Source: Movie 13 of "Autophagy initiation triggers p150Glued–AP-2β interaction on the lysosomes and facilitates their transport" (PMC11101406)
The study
The authors use cultured neurons and non-neuronal cells, including Rat2 rat fibroblasts, to ask how p150Glued and AP-2β come together, and whether mTORC1 inhibition, autophagy, CLIP-170 or microtubule dynamics matter for this.

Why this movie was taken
It belongs to a set (Movies 11-14) checking what low-dose nocodazole, a microtubule drug, does in Rat2 cells. The cells express EB3-GFP (green), which highlights dynamic plus ends of microtubules. The frame labels read EB3-GFP and nocodazole; according to the methods, 100 nM nocodazole was added 1 h before live imaging, so no untreated period is filmed. Single panel, one colour. No clock is printed, and the frame interval and scale bar length are not given in the main text. The file has 600 frames. The cell line and dose come from the text, not from a movie caption.

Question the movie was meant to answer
How is EB3-GFP distributed, and how does it behave over time, in cells treated with low-dose nocodazole?

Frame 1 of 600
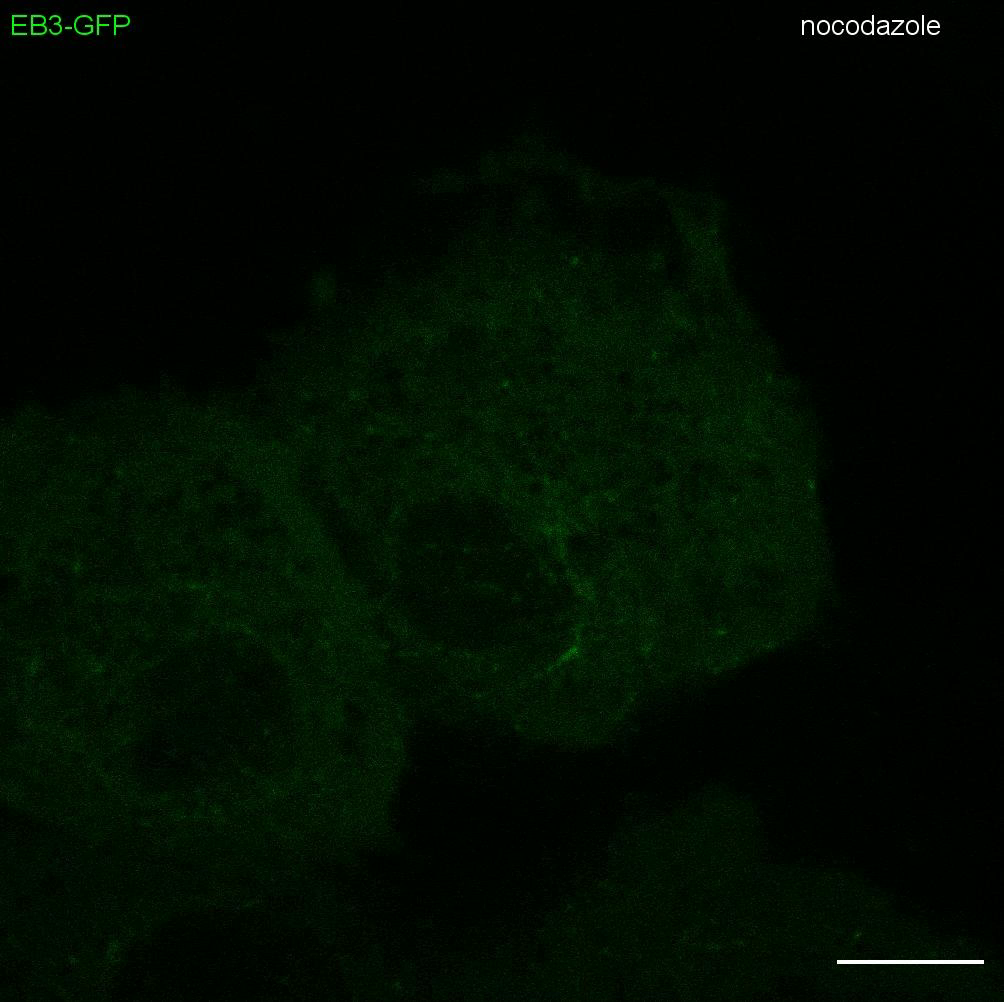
These fibroblasts carry a microtubule network in which tubulin dimers add mainly at plus ends facing outward. EB3 binds the freshly added, GTP-like lattice at a growing end and leaves as that lattice matures, so in untreated cells EB3-GFP typically forms many comet-shaped streaks running toward the cell edge. EB proteins also recruit partners such as CLIP-170 and p150Glued, so losing growing ends would remove docking sites for them. Nocodazole binds tubulin; at about 100 nM it is known mostly to suppress plus-end growth and dynamics rather than dissolve the whole network. The movie asks how many ends still grow, and how they behave, after an hour in the drug.

In this frame most EB3-GFP is unbound in the cytosol, seen as an even haze that is weaker over the nuclei and broken by small gaps, probably vesicles or other organelles. Only sparse, small spots stand out in the cytoplasm and near the edge of the central cell, which fits few or short EB3 caps. Its brightest structures are elongated streaks beside the nucleus, perhaps EB3 along surviving, stable or bundled microtubules. One still image cannot show whether any spot is growing, and without an untreated frame the loss of comets is inferred.

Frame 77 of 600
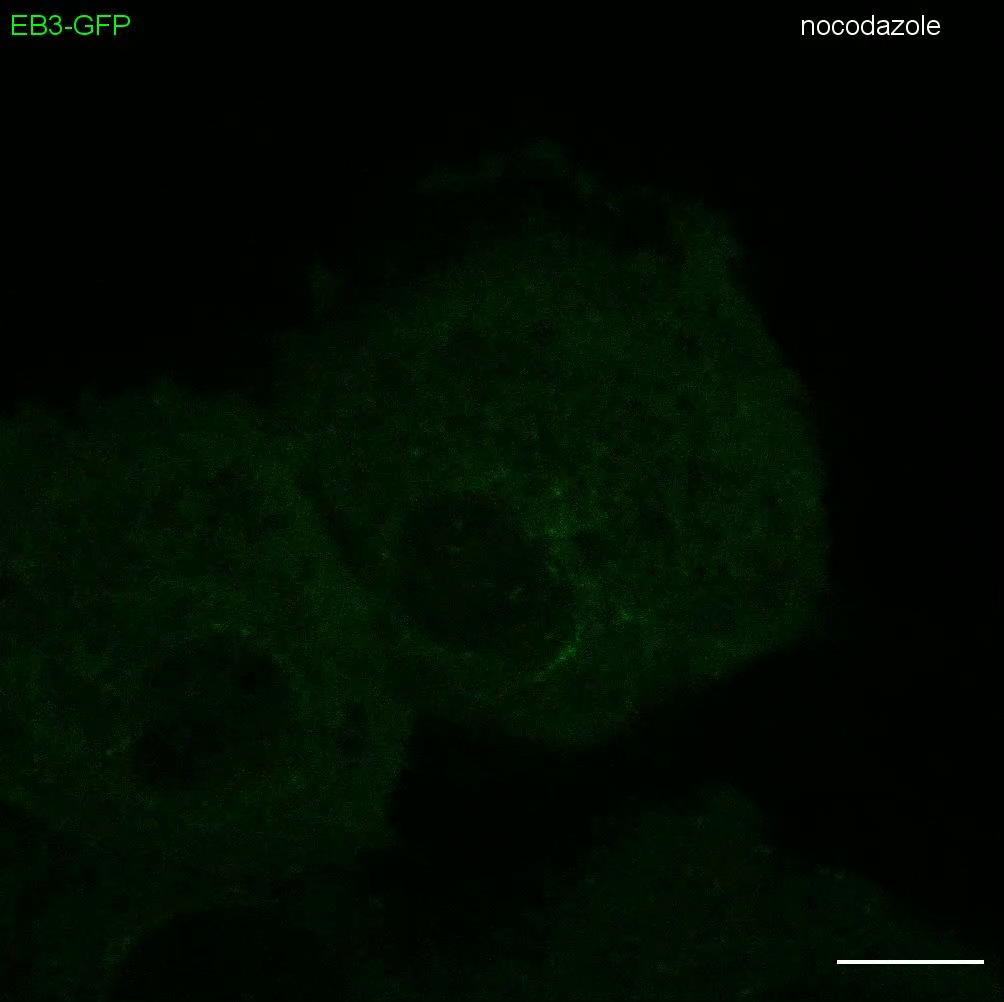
The central fibroblast keeps EB3 in two different states. Beside its nucleus, the curved streak holds its place and shape through the whole interval, with a patchy cluster just above it that changes in detail but stays in the same region. A cap at a growing end would have moved on or vanished, so this supports the earlier idea of EB3 along long-lived or bundled microtubules. The cluster could instead mark the centrosome or Golgi area, where microtubules are nucleated, but no marker shows this.

Elsewhere, small spots appear, hold their place and fade without travelling. A bright one on the free cell edge sits still for about 25 frames before fading, and of about 105 spots that could be followed only one made a directed run while about 80 stayed put. They are probably stalled or barely growing plus ends that keep a little EB3; in other cells, EB3 comets persist at higher nocodazole doses on microtubules that are nearly stationary (PMC8606533). Spots become fewer and fainter by frame 77 but many remain. The diffuse EB3 dims by less than a tenth, probably by bleaching. The cells barely change outline.

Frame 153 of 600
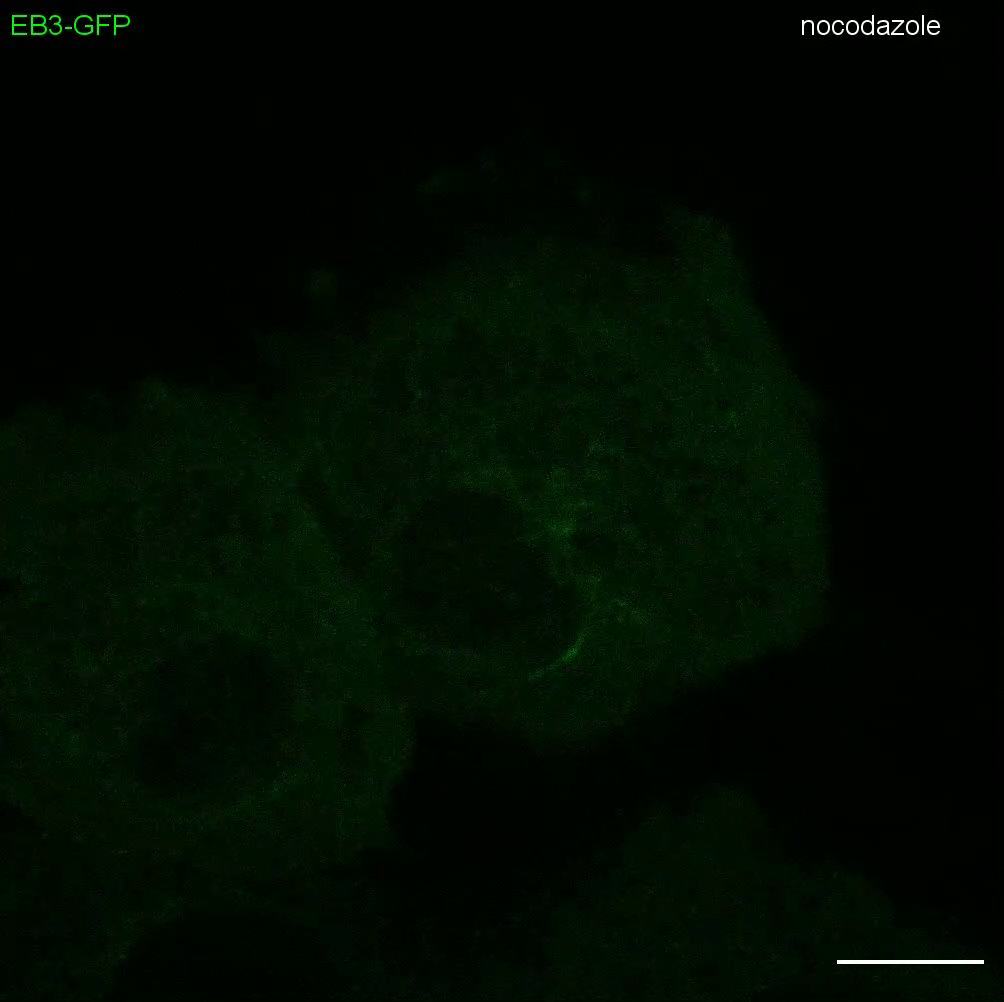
The central fibroblast keeps the same EB3 pattern: a lasting pool beside the nucleus and no travelling plus-end signal elsewhere. The curved streak still hugs the nuclear margin without advancing like a growing tip. In vitro, EB3 exchanges on microtubule ends in under a second (PMC6398475), so a streak this durable probably means that the binding sites persist while EB3 comes and goes. Stable or bundled lattice would provide such sites, and EB3 overexpression might itself favour lattice binding.

The patchy cluster above the streak keeps a focus at the same spot throughout the interval. That slightly strengthens the centrosome idea, since microtubules could keep starting there even if nocodazole stops them growing far. Toward the cell edge, spots are fewer and fainter than at the start, and those that can be followed stay in place; none makes a sustained directed run, as expected if plus-end growth is held down. Fine spots seen over the nucleus also become hard to detect, through bleaching, focus or real loss.

At the cell's free upper margin, the faint arc of thin lamella dims and breaks up, probably through actin-based edge movement or a change in focus.

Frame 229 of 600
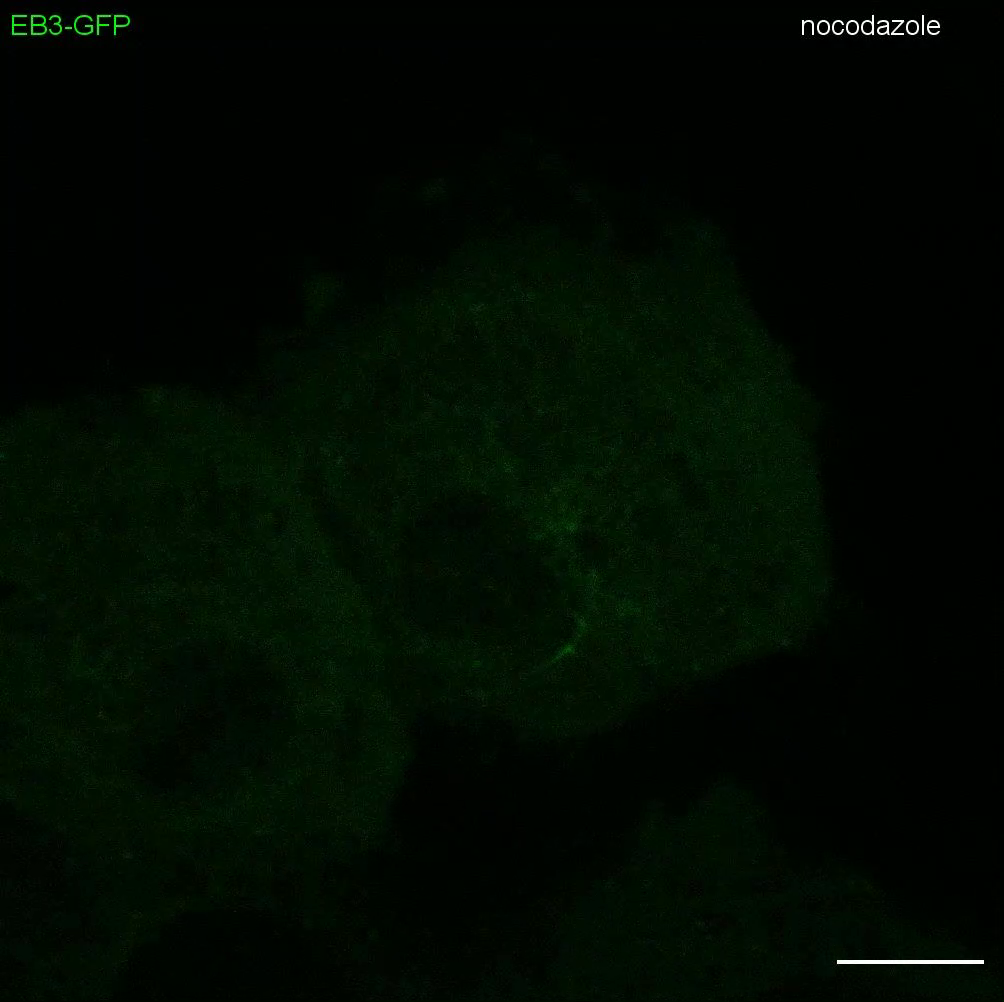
The central fibroblast stays in the same drug-suppressed steady state, with EB3 retained beside the nucleus and no outward comet stream. The curved streak keeps its position and stands somewhat less above the cytosol than at the start; its smooth or broken look in single frames is mostly noise. EB3 occupancy on a persistent microtubule track may be falling slowly, or the track may be drifting out of the focal plane.

The juxtanuclear cluster keeps its place, and faint, variable strands lie between it and the streak. They could be microtubules linking a nucleating site to the perinuclear bundle, but without a tubulin or centrosome marker that is a guess. Just outside the streak, a small EB3 patch weakens around frames 165-185 and is strong again by about frame 229 in nearly the same place. Short, stalled regrowth of local microtubule ends could do this, though no end is seen advancing.

Stationary spots in the outer cytoplasm keep thinning out. This fits few growing ends, although bleaching makes faint spots progressively harder to detect.

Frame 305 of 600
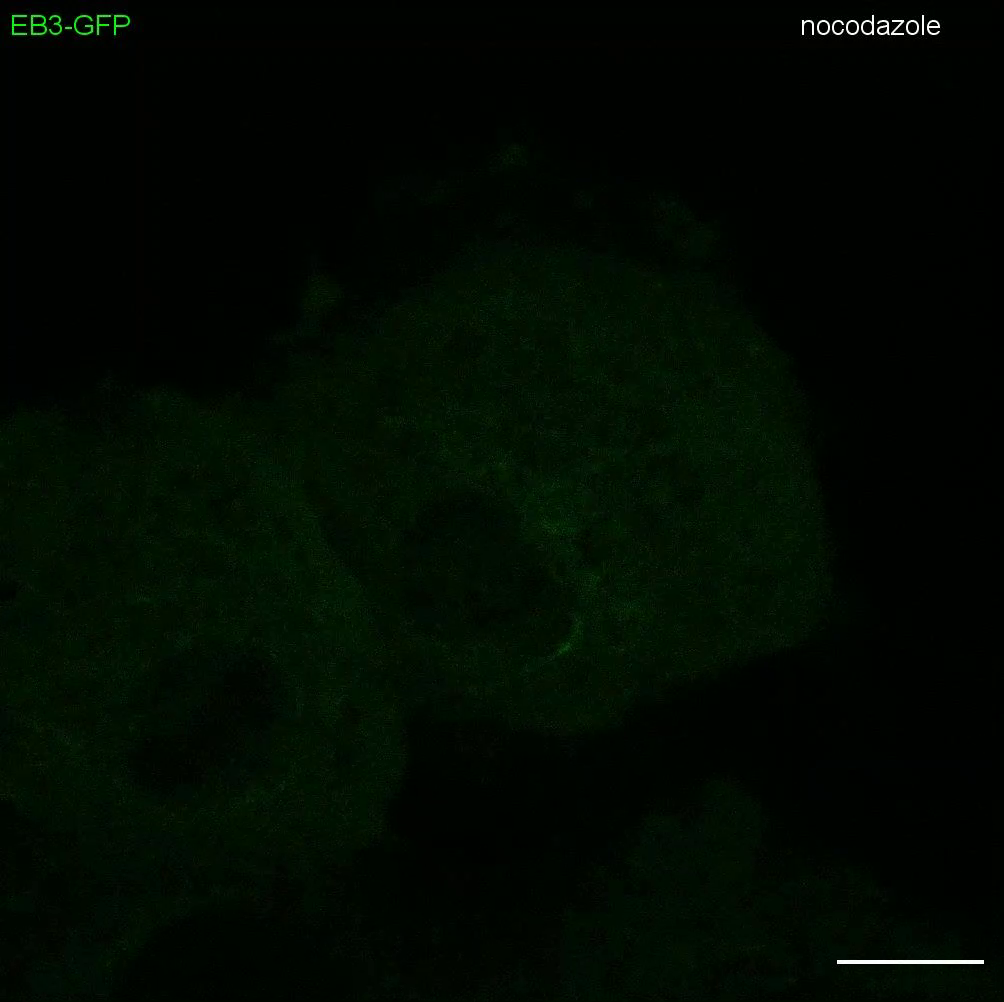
The central fibroblast keeps its juxtanuclear EB3 pool. Relative to the dimming cytosol, the cluster beside the nucleus holds nearly steady, while the streak on the nuclear margin stays in place without advancing. The streak's persistence still favours EB3 exchanging on long-lived lattice. In the outer cytoplasm, small spots and short dashes remain in place near the margin and no outward comet stream appears, so plus-end growth still looks suppressed.

The same cell's margin does change: its tapered free corner, away from the neighbouring cell, narrows to a thin stalk by about frame 267, and the main body behind it rounds off and draws back. Faint patches of cytoplasm are left beyond the main body, set in a very thin lamella. These are probably thin lamella or ruffles, shaped mainly by actin. In other cells, nocodazole doses that disassemble microtubules release GEF-H1 and activate RhoA (PMC7399486), which can raise contractility, but so small a retraction at a low dose could equally be ordinary edge movement.

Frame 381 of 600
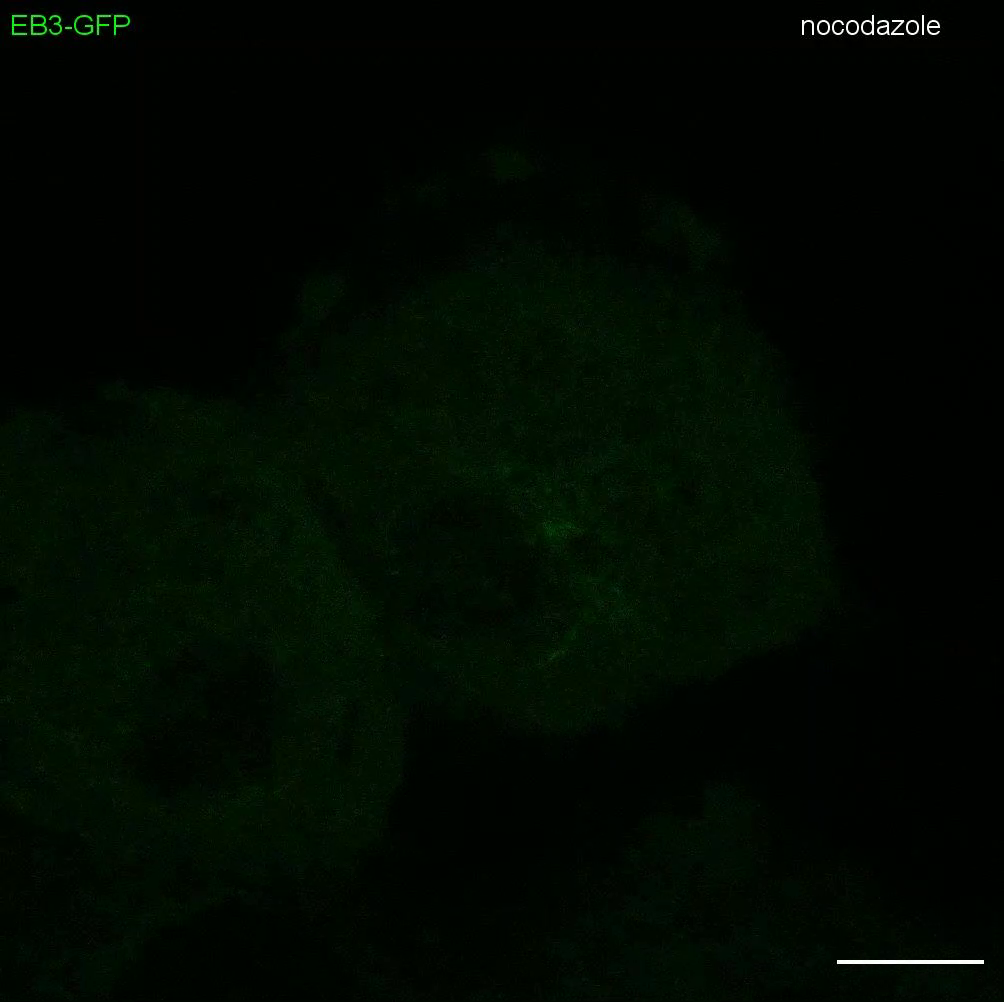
The central fibroblast's two juxtanuclear EB3 sites now change in opposite directions. The cluster stands out more from the cytosol from about frame 347 onward, with a compact focus in its usual place, while the streak along the nuclear margin loses contrast but remains visible throughout and does not move. A fixed spot that gains EB3 fits a centrosome or similar organising site where short microtubules repeatedly start and stall, though this remains unproven without a marker.

Uniform bleaching alone would not dim one site relative to the cytosol while the other brightens. The streak's microtubules may be binding less EB3 or moving out of the focal plane; the nucleus has become less distinct from the cytoplasm than at the start, so a slow focus change is a serious alternative. Near the free margin, stationary EB3 spots and short dashes persist, with no outward comet stream, which fits ends that are present but not growing far.

The free flank of the cell draws back a little further, by about a tenth of the scale bar, while a patch of cytoplasm in the thin lamella beyond it becomes larger and more compact. Actin-driven remodelling probably underlies both.

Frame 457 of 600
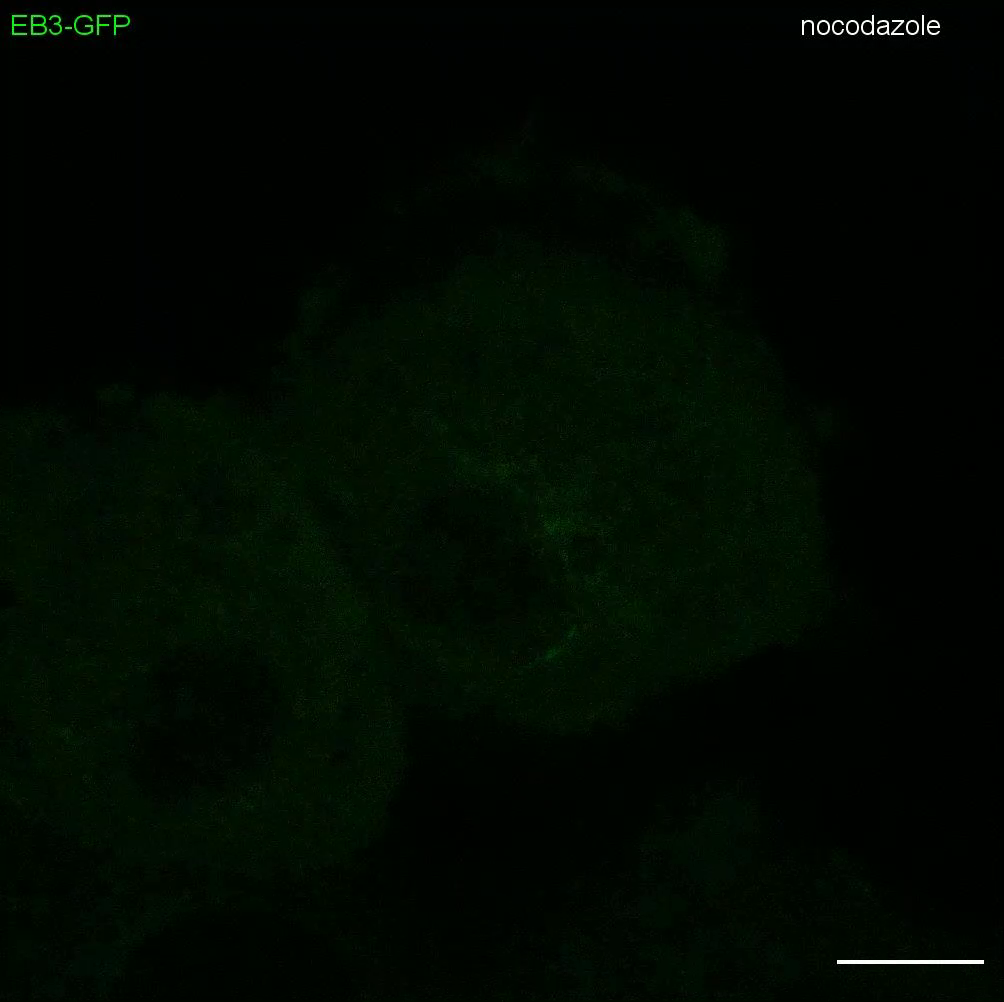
The central fibroblast keeps its EB3 streak along the nuclear margin in the old position, with contrast levelling off and recovering slightly. Its binding sites therefore persist while EB3 occupancy or focus varies.

The juxtanuclear cluster reaches its strongest contrast of the movie so far around frames 404-423, about 2.7 times the surrounding cytosol, and then eases slightly without leaving its place. The rounded EB3-poor gap beside it, probably an organelle or vacuole excluding cytosol, has been there since the start and becomes less dark. Partial filling of the view by cytosol above or below it, as focus drifts, would explain that. Both EB3 sites fluctuate around fixed positions, as expected if EB3 keeps exchanging at an organising site and on stable lattice, though neither is marked.

Near the free margin, a bright spot holds its place around frames 396-406 and is then gone, and a short EB3 dash close to it stays put from the start of the interval to about frame 446. Stalled plus ends or short stable segments could do this. No outward comet stream appears, consistent with continued suppression of growth.

Beyond the main body, the lamella becomes a more continuous arc with brighter patches, and a small bulge begins to form on the free outer margin by frame 457.

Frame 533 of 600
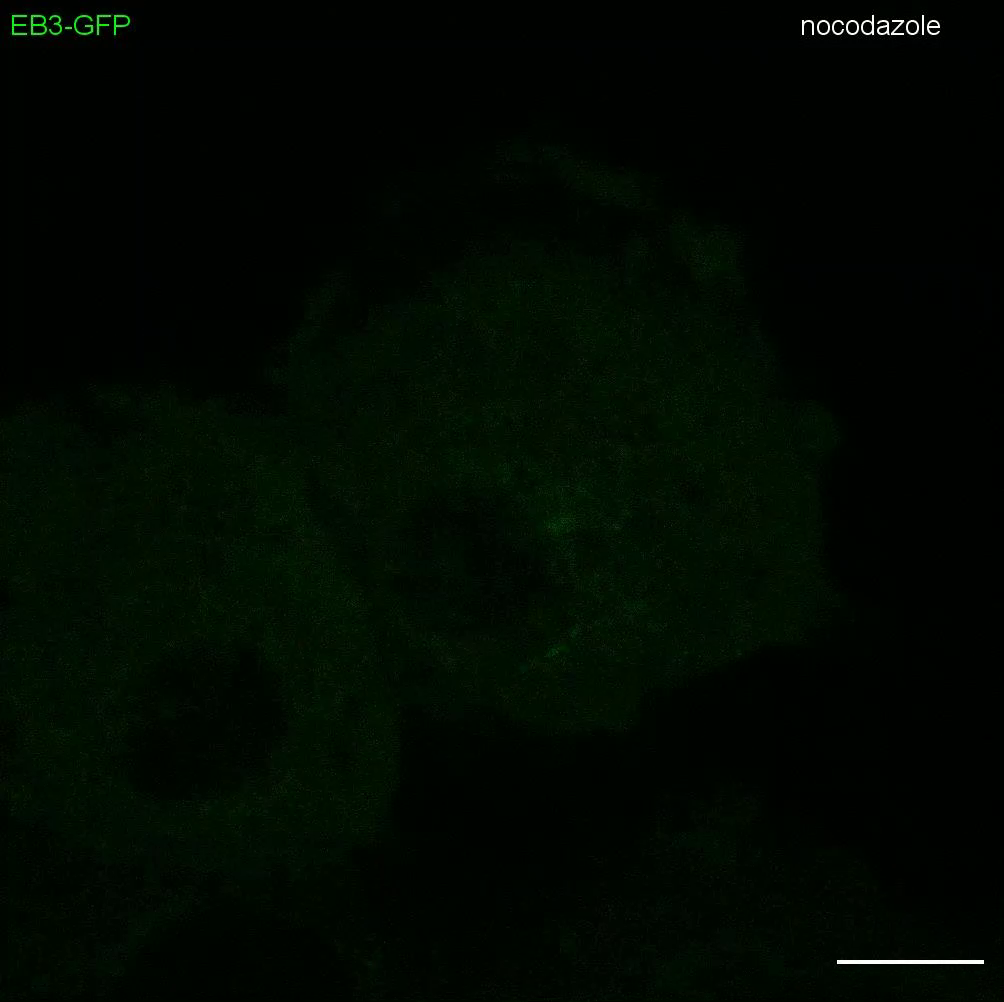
The central fibroblast keeps EB3 at the same two juxtanuclear sites, with no new sign of sustained plus-end growth. The cluster is slightly stronger around frames 499-518 and otherwise changes little, and the streak remains on the nuclear margin in its old position. Its dim, broken look in single frames is mostly noise as the signal bleaches. Signal held at fixed positions still fits EB3 exchanging on persistent sites, but small fluctuations in so weak a signal could also come from focus drift.

The rounded EB3-poor gap beside the cluster is still in place, so the organelle or vacuole that probably excludes cytosol there has neither moved nor collapsed.

At the same cell's free outer margin, the small cytoplasm-filled bulge enlarges, is clear by about frame 476 and persists, while the thin lamella beyond the main body gathers into a brighter arc. Local actin-driven protrusion or a bleb could explain the bulge. The edge therefore remains active without a visible outward comet stream, though nothing here ties that activity to nocodazole.

